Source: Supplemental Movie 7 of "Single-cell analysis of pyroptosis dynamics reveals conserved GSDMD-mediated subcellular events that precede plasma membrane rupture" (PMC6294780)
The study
The authors trigger pyroptosis, a lytic form of cell death driven by inflammatory caspases, in primary mouse bone marrow-derived macrophages and film single cells by live spinning disk confocal microscopy.

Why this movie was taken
It is part of the series on mitochondria. The macrophages carry a functional NLRP1b allele (B6 Nlrp1b+), so anthrax lethal toxin (LeTx) can activate their NLRP1b inflammasome. Upper row: mock-treated. Lower row: LeTx-treated, filmed from the time of stimulation. Left: transmitted light (apparently DIC). Right: fluorescence, maximum intensity projection of a z-stack (5 or 8 planes, 2 µm apart). Red is TMRM, a mitochondrial dye whose signal depends on mitochondrial membrane potential. Green is Sytox Green, a dye in the medium used to report loss of plasma membrane integrity. Frames are 3 min apart; the printed clock (read as h:min) runs from 00:00 to 02:57, with zero the start of imaging. Scale bar 10 µm.

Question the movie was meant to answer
Does the TMRM signal change in LeTx-treated cells compared with mock-treated cells, and if so, when relative to any Sytox Green uptake?

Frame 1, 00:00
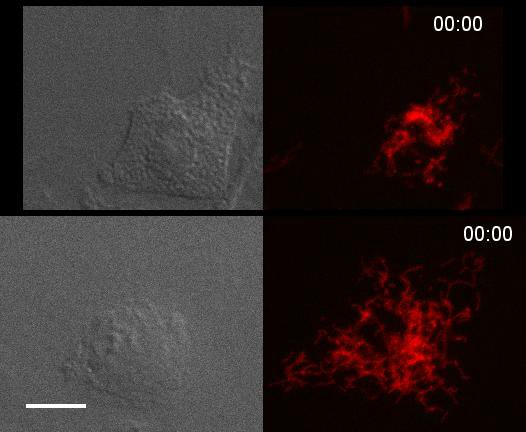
Both macrophages are alive at the start, with polarised mitochondria and intact plasma membranes. Respiration pumps protons out of the mitochondrial matrix, and the resulting potential draws in cationic TMRM. In the LeTx-treated cell, the dye fills long, branched mitochondria that crowd around a dark, probably nuclear, area and reach into the thin periphery. The mock-treated cell also holds TMRM, but its mitochondria are more clumped and punctate around the nucleus, and its cytoplasm is granular in transmitted light. Because the two cells differ before any response, each is best compared with its own start, and brightness between them says little about relative potential.

Neither cell shows Sytox Green signal. This dye is excluded by an intact membrane and brightens on binding nucleic acid, so its entry would mark permeabilisation.

From other work, LeTx's protective antigen delivers the protease lethal factor into the cytosol, where it cleaves NLRP1b. Proteasomal degradation then frees a fragment that activates caspase-1, which cleaves gasdermin D into a pore-forming fragment. These steps take time, so a healthy-looking cell is expected at time zero. The experiment asks whether mitochondria lose potential before the membrane fails, or only as a consequence of that failure.

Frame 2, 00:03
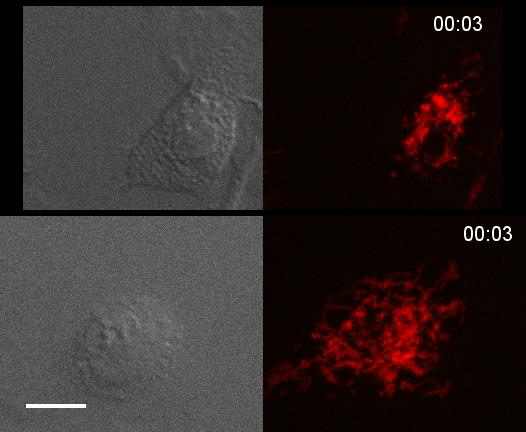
Both macrophages keep their mitochondria polarised and their plasma membranes sealed, and the changes over these three minutes look like ordinary motility. The mock-treated cell draws in one side by several micrometres and raises a small projection near its upper margin, while its opposite border moves little, so it has reshaped and not simply drifted. This is probably actomyosin-driven remodelling. Its mitochondria move with the cell body and now ring a clearer dark area, which supports reading that area as the nucleus.

In the LeTx-treated cell, peripheral mitochondria have swung into new positions, some now running along the upper margin, yet they remain long and branched and retain TMRM. Such rearrangement probably reflects transport along microtubules and shape change at the cell edge; the mock cell's mitochondria rearrange too, so it is no evidence of toxin action. Neither cell shows Sytox Green signal. If the toxin has begun acting on NLRP1b, the consequences have not reached mitochondrial potential or membrane integrity.

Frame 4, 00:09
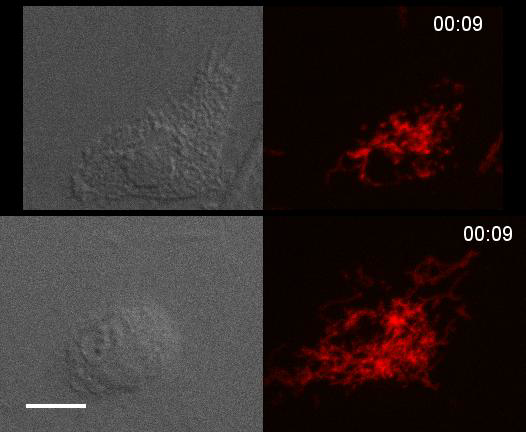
The mock-treated macrophage is crawling, while both cells keep polarised mitochondria and show no Sytox Green signal. After a few minutes of reshaping nearly in place, its front advances in the last three minutes, and the nucleus shifts by more than its own width, leaving a tapered arm behind. The neighbouring cell's border hardly moves, so this is not stage drift. Actin-driven protrusion and myosin contraction probably move the cell.

Its mitochondria travel with the nucleus, and the earlier clumps open into thinner, partly tubular strands, one curving around the nuclear edge. The bright clumps dim slightly, but spreading of overlapping mitochondria would do this in a projection without any loss of potential.

In the LeTx-treated cell, some mitochondria gather near the centre as others extend into a long peripheral branch, well beyond the cell body visible in transmitted light; thin lamella probably surrounds them. They remain filamentous, without sustained TMRM loss, so nine minutes of LeTx has produced no visible mitochondrial collapse or membrane rupture.

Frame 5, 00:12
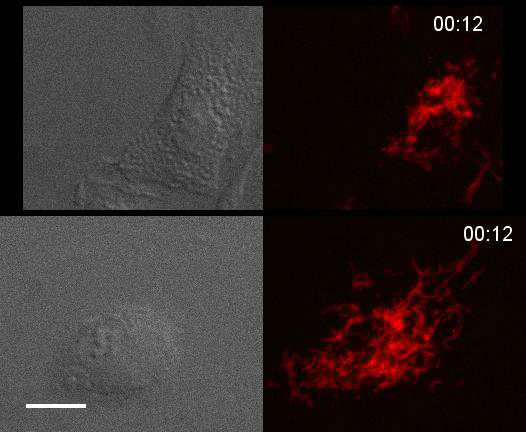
The mock-treated macrophage has reversed course. Its nucleus and surrounding mitochondria move about 10 µm in three minutes, into the arm that earlier trailed it. That arm was therefore not just a passive tail, as the previous note implied, but a site the cell could repolarise toward. The opposite end stays spread as a thin, ridged sheet, probably held by adhesions and under tension, while actomyosin contraction likely pulls the cell body forward. The neighbouring cell's border barely moves, so this is real migration.

Most mitochondria stay on the same side of the nucleus, so they now lead it. They pack together and brighten again, which supports reading the earlier dimming as spreading rather than lost potential.

In the LeTx-treated cell, mitochondria draw in slightly at one end, while those at the opposite end form curved, branched tubules. They stay filamentous and TMRM-loaded, and neither cell shows Sytox Green signal, so there is still no visible toxin response at 12 minutes.

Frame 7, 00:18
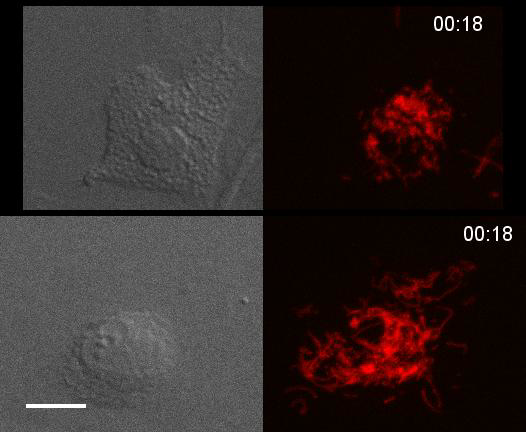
The mock-treated macrophage changes direction again, which suggests it is exploring, with no single front dominating. It first withdraws much of the thin ridged sheet, as expected if adhesions there released. Within the next three minutes it spreads a broad new lobe between the two old ends, anchored by a narrow corner. Its nucleus moves several micrometres back toward the side it had just left, while the neighbour's border stays nearly still. Fresh actin protrusion probably drives this spreading. Its mitochondria loosen into a more even ring of short pieces around the nucleus but hold TMRM.

In the LeTx-treated cell, mitochondria pull in from one end, and loops stay in the periphery. They now outline a dark oval more sharply. In transmitted light the oval lies over a pitted, rounded patch beside the smooth dome, so it is probably the nucleus, with the pits perhaps nucleoli. The cell body's outline also looks crisper, which may only be focus. Mitochondria remain filamentous and polarised, and neither cell takes up Sytox Green, so no toxin-specific response is visible at 18 minutes.

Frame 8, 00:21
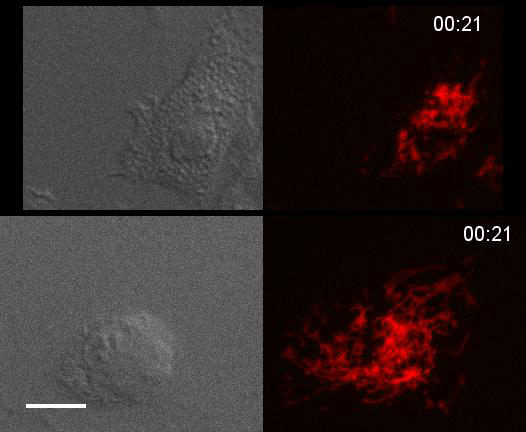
The mock-treated macrophage now moves back into the arm it had kept extended. Its nucleus moves about 5 µm that way while the opposite side withdraws, leaving a ragged edge and a thin point, probably retraction fibres where adhesions still hold. The lobe spread by 00:18 was therefore short-lived. Most mitochondria again lead the nucleus, and the network elongates along the new axis, with one thin strand entering the arm, probably along microtubules. TMRM brightens where mitochondria pack together, as in the earlier reversal.

In the LeTx-treated cell, tubules fan out and bridge the earlier gap between central and peripheral mitochondria. The dark oval loses its sharp mitochondrial outline, but the pitted patch beneath it persists in transmitted light and still holds less than half the TMRM of its surroundings. This favours a nucleus whose surrounding mitochondria have rearranged over a gap that has closed. The cell body looks smoother on one side, but focus could explain this. Mitochondria stay long and polarised, and neither cell shows Sytox Green signal, so toxin-driven damage is still not visible.

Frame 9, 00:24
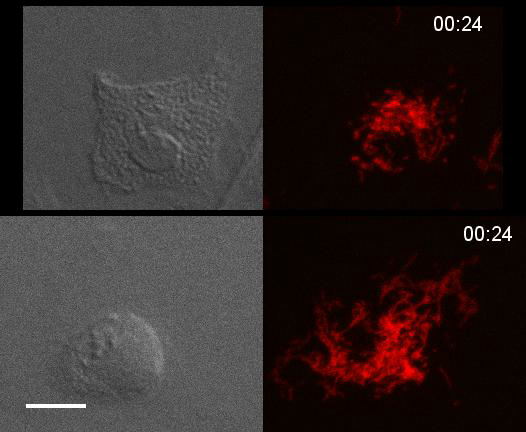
The mock-treated macrophage reverses again. Its nucleus travels about 7 µm back as the long arm withdraws, while a broad, thin sheet spreads on the side that had just retracted. The sheet's upper edge curves inward between two corners, as expected if adhesions hold the corners while actomyosin tension pulls the margin between them. Flattening may be why the nucleus stands out in transmitted light; it matches the TMRM-free area, confirming that reading. Mitochondria redistribute around it as shorter-looking pieces, but most stay polarised.

In the LeTx-treated cell, mitochondria withdraw from one flank, extend further on the opposite side and open wider loops around dark gaps, the clearest of them over the pitted patch that is probably the nucleus. The main body shifts 1–2 µm the same way and looks more domed, perhaps early rounding, though motility or focus could explain this. The network stays filamentous and TMRM-loaded, and neither cell shows Sytox Green signal, so no clear toxin-specific damage is visible at 24 minutes.

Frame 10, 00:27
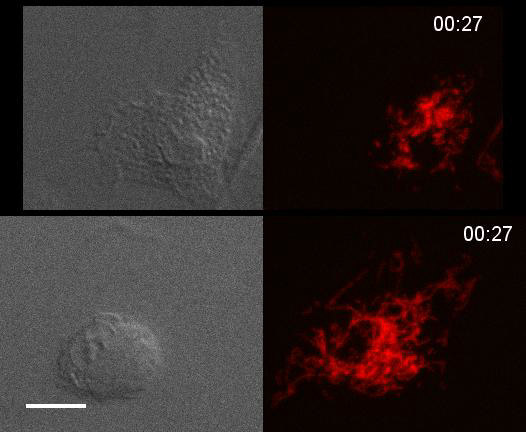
The mock-treated macrophage swings back toward its neighbour, moving its nucleus about 5 µm as the upper corner of the sheet farthest from that neighbour withdraws. It keeps a lobe beside the neighbour and a thin, granular sheet behind, so it repolarises while still well spread, probably by releasing adhesions on one side while holding others. The nucleus stands out less in transmitted light, but the TMRM-free area still tracks it. Mitochondria condense into brighter clumps on the lobe side, again consistent with packing.

In the LeTx-treated cell, thin mitochondrial tubules reach into the upper periphery, including a long straight strand and a small loop, probably drawn along microtubules through thin lamella. The main body shifts slightly back and shows a wrinkled margin around a smoother dome; with mitochondria spreading outward, this weakens the suggestion of early rounding. Mitochondria outline the dark oval again, still over the pitted, rounded patch, which supports reading it as the nucleus. TMRM persists and neither cell shows Sytox Green, so potential and membrane integrity still hold.

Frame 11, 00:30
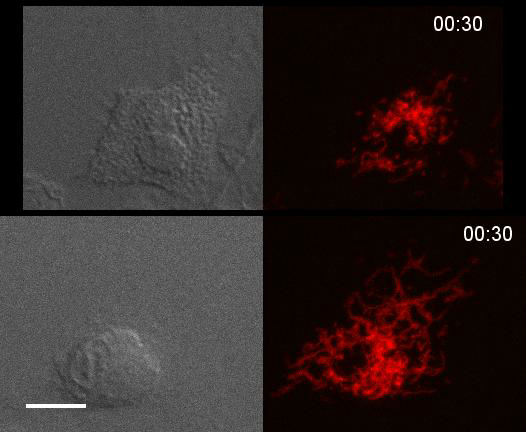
The mock-treated macrophage reverses yet again, moving its nucleus about 4 µm away from its neighbour, withdrawing its near side and spreading the far side into a broad sheet with two sharp corners. Its margin bows inward between the corners, as before, probably because adhesions hold them against actomyosin tension. The nucleus stands out again in transmitted light as the cell flattens, and it matches the TMRM-free area. Mitochondria loosen into smaller pieces and short curved strands but stay polarised. The neighbour's border now also reshapes, so it is no longer a fixed reference, though the cell's changed outline still shows real migration.

In the LeTx-treated cell, the isolated peripheral strands give way to a connected-looking mesh of loops and junctions, perhaps through transport and fusion, although crossing tubules would look similar in projection. The dark oval persists beside dense central mitochondria. The cell body lowers slightly and remains folded along one flank, arguing further against early rounding. Long, TMRM-loaded tubules and absent Sytox Green signal show no visible mitochondrial collapse or membrane failure at 30 minutes.

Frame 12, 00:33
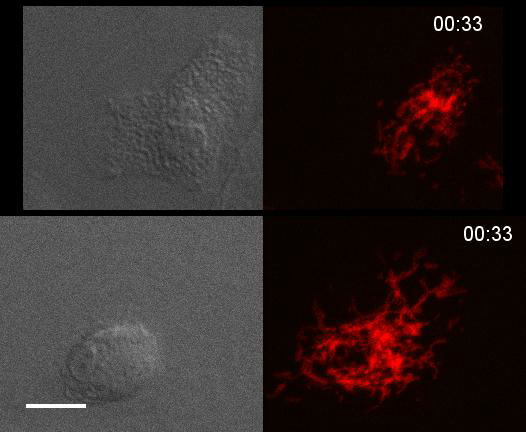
The mock-treated macrophage reverses once more, pushing a broad granular lobe past its neighbour's upper side and carrying its nucleus about 5 µm in that direction. The opposite sheet narrows but keeps its two corners, so adhesions there probably still resist contraction. The TMRM-free area moves with the nucleus. Mitochondria leave the trailing sheet and align along the new axis, most packing brightly ahead of the nucleus while thinner strands line its sides, probably following reoriented microtubules. Potential is therefore maintained through repeated repolarisation.

In the LeTx-treated cell, the peripheral mesh seen at 00:30 opens into separate, thicker-looking branches, so that connectivity was short-lived or partly due to crossing tubules. Mitochondria draw in around the dark oval, and some distal pieces look isolated, perhaps through transport or fission. TMRM looks somewhat brighter, which bundling or focus could explain without higher potential. The cell body is slightly more compact and less folded, too little to call rounding. Neither cell shows Sytox Green, so both membranes still appear intact.

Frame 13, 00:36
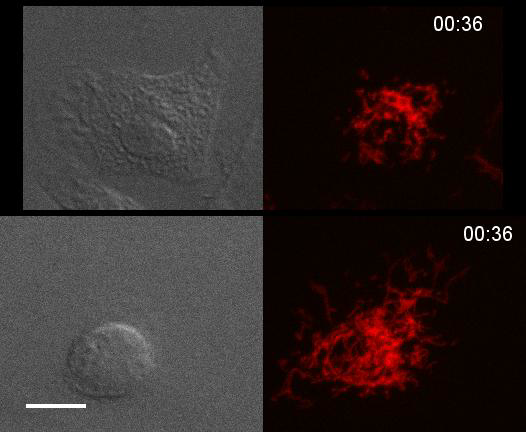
The mock-treated macrophage abandons the lobe beside its first neighbour and repolarises the other way. Its nucleus moves about 7 µm as the lobe withdraws to a thin, pointed corner and a broad sheet spreads ahead. The margin between the two corners bows inward again, fitting adhesions that resist actomyosin tension. Most mitochondria now lie behind or beside the nucleus, loosened into short pieces and small loops that still hold TMRM. Another cell's edge appears nearby, so contact could be influencing these reversals.

In the LeTx-treated cell, the thicker upper branches give way to thin, dim strands while a dense, fine mesh fills the centre. Some mitochondria have probably been drawn inward, and thinning or a focus change could dim the rest; the bright central network argues against general depolarisation. The cell body narrows by about 2 µm and becomes smoother and more domed, again raising possible early rounding, but mitochondria still extend well beyond it. Neither cell shows Sytox Green signal.

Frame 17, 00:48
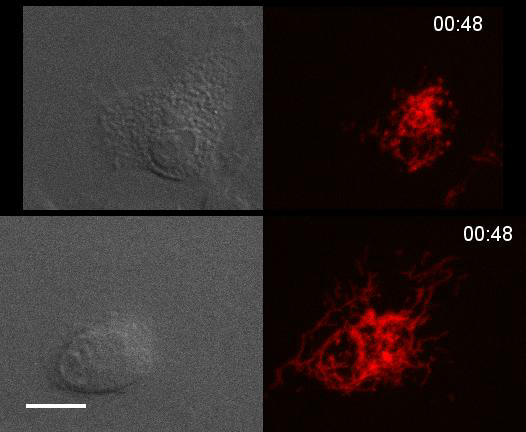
The LeTx-treated macrophage is still actively reshaping, with no visible mitochondrial collapse or membrane failure at 48 minutes. Its domed body extends a granular protrusion on one side, then lowers and lengthens by about 2 µm, so the possible early rounding at 00:36 was a passing shape change. Long mitochondrial tubules reappear in the periphery, which argues that the thin, dim strands seen then had not lost potential for good. A ring of mitochondria again outlines the dark oval, which lies over the rounded, pitted structure in transmitted light, about 6–7 µm long; this further supports the nuclear reading, although some tubules cross it.

The mock-treated macrophage extends an arm, pulls in its opposite side, spreads back briefly, then shifts toward the arm again. Its mitochondria stretch into strands as the arm grows, then become shorter and more bead-like while holding TMRM, so such shortening alone would not indicate toxin action. Neither cell shows Sytox Green signal.

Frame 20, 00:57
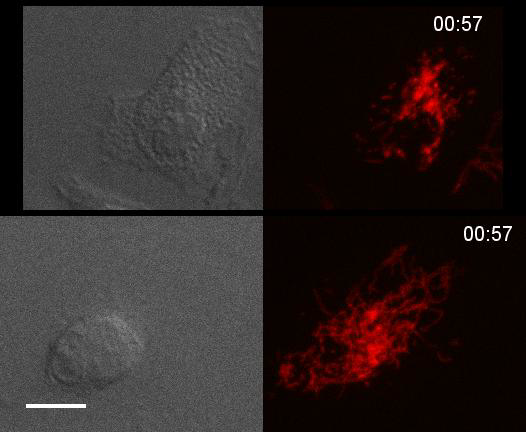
The LeTx-treated macrophage still keeps a polarised, filamentous mitochondrial network and a sealed membrane at 57 minutes. Its tubules draw in from the upper flank and realign along the cell's long axis, with slender, branching strands fanning out at one end and a small cluster at the other. Reoriented microtubules probably guide this, since the strands lengthen without breaking up or losing TMRM. The dark oval narrows as tubules cross it, while the rounded structure in transmitted light persists; a nucleus overlaid by mitochondria would explain both. The cell body shortens into a more domed, wrinkled form, then lengthens slightly, so sustained rounding is not evident.

The mock-treated macrophage spreads broadly, briefly tapers to a point, then extends a wide granular arm on the opposite side. Its nucleus dips back and returns, ending near its start, while mitochondria pack brightly on the arm side, ahead of any clear nuclear advance. Neither cell shows Sytox Green signal.

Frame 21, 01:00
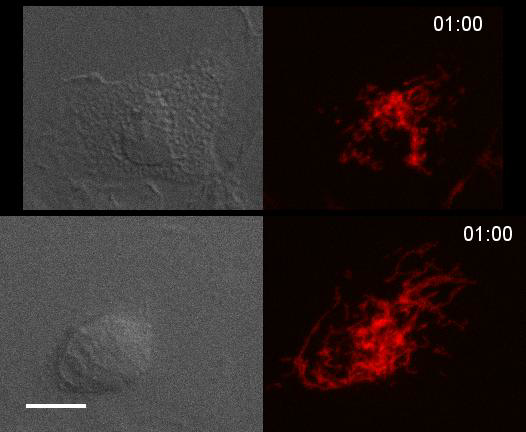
The mock-treated macrophage abandons its wide arm and repolarises again. It draws the arm in while a thin sheet with a ruffled, ridge-like margin spreads on the opposite side, probably through fresh actin protrusion, and its nucleus moves about 5 µm that way. Mitochondria follow, so the bright packing on the arm side at 00:57 did not predict the next nuclear move. They regroup around the nuclear gap, with a small loop and fine strands left toward the old arm, still holding TMRM.

The LeTx-treated macrophage shifts about 2 µm toward its fan of mitochondrial strands. The small cluster at the other end draws in, while the fan gathers into longer, bundled tubules and another strand arcs around the rear flank, probably along microtubules. The round structure's outline softens into ridged, pitted relief, but the TMRM-poor oval stays over it, so it remains probably the nucleus. This coordinated remodelling, with TMRM retained and no Sytox Green signal, gives no sign of mitochondrial collapse or membrane failure at one hour.

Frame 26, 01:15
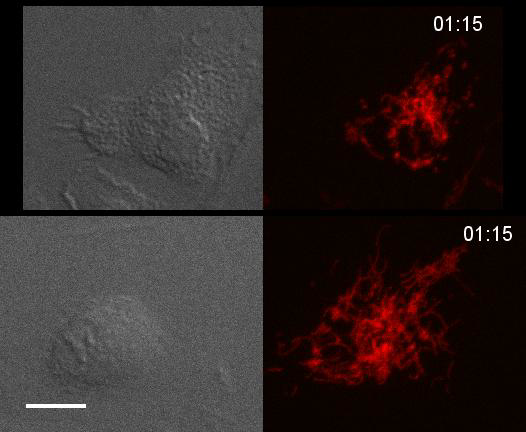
The LeTx-treated macrophage spreads its mitochondria outward, with no sign of rounding or death at 75 minutes. The bundled tubules and the arc along its rear flank gradually open into a network of loops and fine branches, and new strands reach the upper and opposite flanks. This probably reflects transport along microtubules as the cell flattens: its domed body widens by about 3-4 µm and its edges soften, though focus could contribute to the softening. The thin peripheral strands look dim beside the dense centre, but they stay continuous and filamentous, so thinness explains this better than lost potential.

The mock-treated macrophage first pulls toward its upper arm, leaving spiky, probable retraction fibres. It briefly spreads back as a broad sheet, with mitochondria stretched into it, then withdraws again. Its nucleus ends about 5 µm nearer the arm, ringed by short, curved, TMRM-loaded pieces. Neither cell shows Sytox Green signal, so both membranes still appear sealed.

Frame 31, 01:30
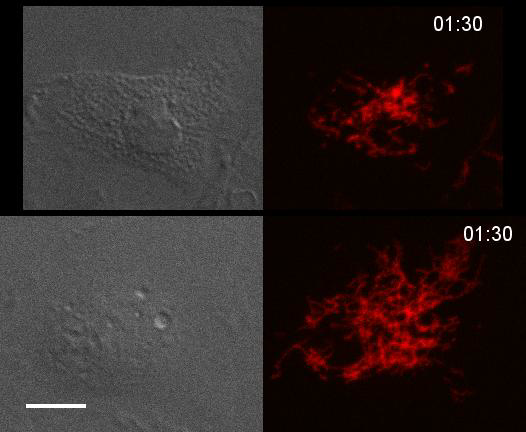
The LeTx-treated macrophage flattens further and forms vacuole-like compartments, while its mitochondria stay polarised and its membrane sealed. Its dome fades gradually until little relief is left, partly perhaps through focus. By 01:27 a round body about 3 µm wide appears and persists, joined by smaller ones by 01:30. A gap in the mitochondrial network lies at about the same place, so the body is probably an internal vacuole, perhaps a macropinosome, more than a surface bleb. Macrophages make these routinely, so it does not show toxin action.

Mitochondria first encircle the dark oval, then that ring partly opens. At 01:24 the oval fits a faint rim about 7 µm wide that encloses a few pits, as expected of a nucleus seen through thinner cytoplasm. Elsewhere, fine strands give way to a coarser mesh, which could reflect bundling, fusion, slight swelling or focus; retained TMRM argues against depolarisation.

The mock-treated macrophage withdraws and re-extends its upper arm, then spreads the opposite way, carrying its nucleus about 5 µm with its TMRM-loaded mitochondria. Neither cell shows Sytox Green signal at 90 minutes.

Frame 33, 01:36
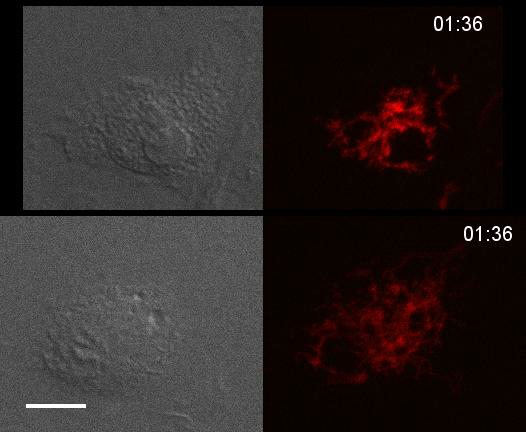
The LeTx-treated macrophage shows its first probable loss of mitochondrial potential, while its plasma membrane still excludes Sytox Green. At 01:33 its tubules were bright and again ringed the dark oval; by 01:36 TMRM drops across both centre and periphery, and the upper strands nearly vanish. Thinning cannot explain this, because the dense centre dims too. Residual signal still traces a blurred network, so depolarisation is partial and precedes obvious fragmentation.

Caspase-1 activity or early gasdermin D pores, too few or too small to admit detectable Sytox Green, might disturb ion balance and mitochondria. Plasma membrane depolarisation would also reduce TMRM loading. The cell body shows more relief and a clearer edge, so a focus shift could contribute; persistence of the dimming would argue against that. The vacuole-like body becomes less distinct.

The mock-treated macrophage withdraws its far side and moves its nucleus about 3 µm, ringed by bright mitochondria, so the dimming is not shared.

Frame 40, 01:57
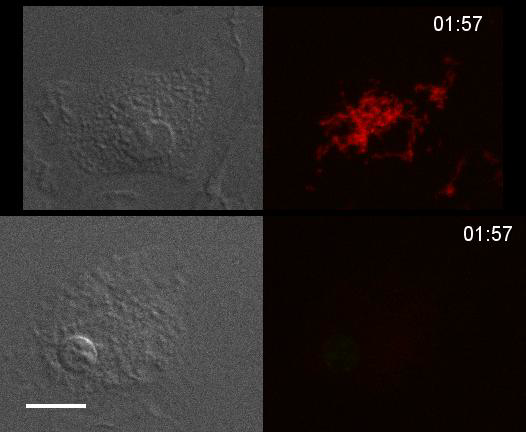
The LeTx-treated macrophage loses nearly all its mitochondrial potential first, and within minutes its plasma membrane begins to admit Sytox Green. TMRM falls to about half between 01:33 and 01:36, is a faint haze by 01:39 and has not recovered by 01:57, which rules out a passing focus shift. At 01:39 the cytoplasm also turns coarsely granular and the vacuole-like bodies vanish, so structural collapse accompanies the potential loss. Gasdermin D pores too few to admit much Sytox Green may already be upsetting ion balance. Gasdermin D fragments can also permeabilise mitochondria in other work (PMC6459836), and plasma membrane depolarisation could add to the TMRM loss.

The nuclear rim stands out at 01:39, then becomes a sharply edged disc about 6 µm wide by 01:51, probably as the nucleus rounds up. The cell stays spread, with no visible ballooning. Sytox Green is doubtful at 01:42, faintly fills the disc at 01:45 and roughly triples by 01:57. Entry is thus detectable about 6–9 minutes after TMRM began to fall, and 3–6 minutes after it was nearly gone. This confirms the dark oval was the nucleus.

The mock-treated macrophage keeps reshaping with bright TMRM and no Sytox Green.

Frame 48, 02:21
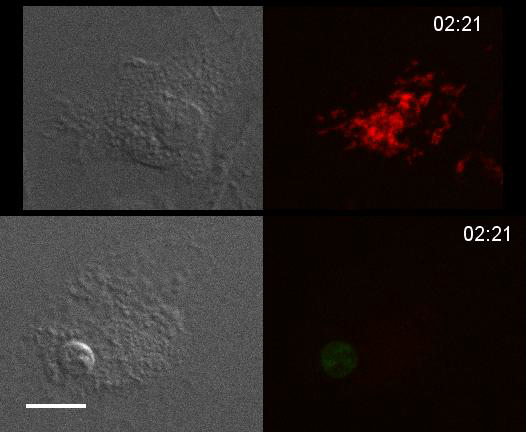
The LeTx-treated macrophage is now a depolarised, permeable cell whose nucleus slowly accumulates Sytox Green. The nuclear signal rises only slightly until about 02:06, then becomes clear by 02:18–02:21, while TMRM stays near background. This gradual rise, with no sudden jump, probably reflects dye leaking through gasdermin D pores or small membrane lesions and then binding chromatin; loosening chromatin could also add binding sites. Sytox Green fills the nuclear disc unevenly, perhaps marking dense chromatin. The nucleus stays whole and about 6 µm wide, without the fragmentation typical of late apoptosis.

The cell's footprint stays largely spread, probably still held by adhesions, although permeable. Its cytoplasm becomes coarser and its upper margin fainter, perhaps as soluble contents leak out and organelles swell.

The mock-treated macrophage keeps migrating: its nucleus shifts about 5–6 µm toward the upper arm as mitochondria stretch into strands and regroup into shorter pieces. Its retained TMRM and absent Sytox Green argue against general photodamage or dye bleaching.

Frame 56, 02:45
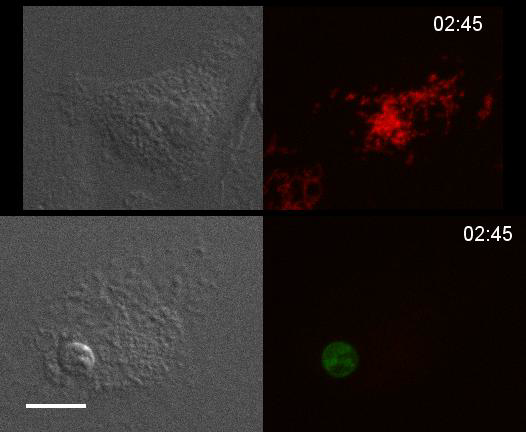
The LeTx-treated macrophage keeps taking up Sytox Green, now about an hour after it was first detectable, and its mitochondria show no recovery of potential. The nuclear signal climbs steadily, about doubling since 02:21, without a jump or clear plateau. A dye this small should pass a widely open membrane within minutes, so the slow rise suggests restricted entry, chromatin that becomes accessible gradually, or both. Brighter patches and darker gaps persist inside the nucleus, probably reflecting chromatin organisation. The nucleus remains about 6 µm wide and stationary, so the brightening is not simply condensation. The coarse cytoplasm also stays spread, like an adherent remnant that no longer remodels.

The mock-treated macrophage pulls in one side, then re-extends a corner there with an inward-bowed margin. Its mitochondria regroup from a broad network into a dense cluster beside the nuclear area, with a strand arching over it. Another cell with looped, TMRM-loaded mitochondria moves in nearby, further evidence that unstimulated cells stay polarised.

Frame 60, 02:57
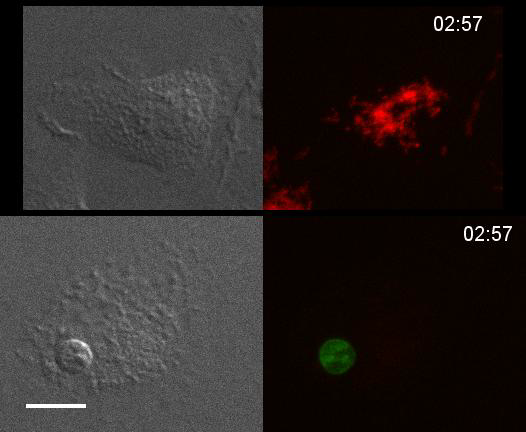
The LeTx-treated macrophage ends the movie as a spread, inert remnant, with its mitochondria still depolarised. Nuclear Sytox Green rises by about another sixth over these 12 minutes, at a slowing rate, so uptake is approaching a plateau but has not clearly reached one. Dye entry may be nearing equilibrium, or accessible chromatin sites may be filling. The nucleus stays whole and about 6 µm wide, with uneven chromatin staining, while the cytoplasm remains coarse and granular.

The mock-treated macrophage still remodels. It tapers to a point, withdraws that end by 02:54 leaving spiky, probable retraction fibres, then by 02:57 spreads a thin sheet there with ridge-like ruffles, probably driven by fresh actin assembly. Its TMRM-loaded mitochondria arch around the nuclear gap, and Sytox Green stays out.

In this cell, then, TMRM collapses at 01:36–01:39, and Sytox Green becomes detectable only a few minutes later, at 01:42–01:45. That order does not prove that mitochondrial failure causes membrane failure: pores passing ions could precede visible dye entry.

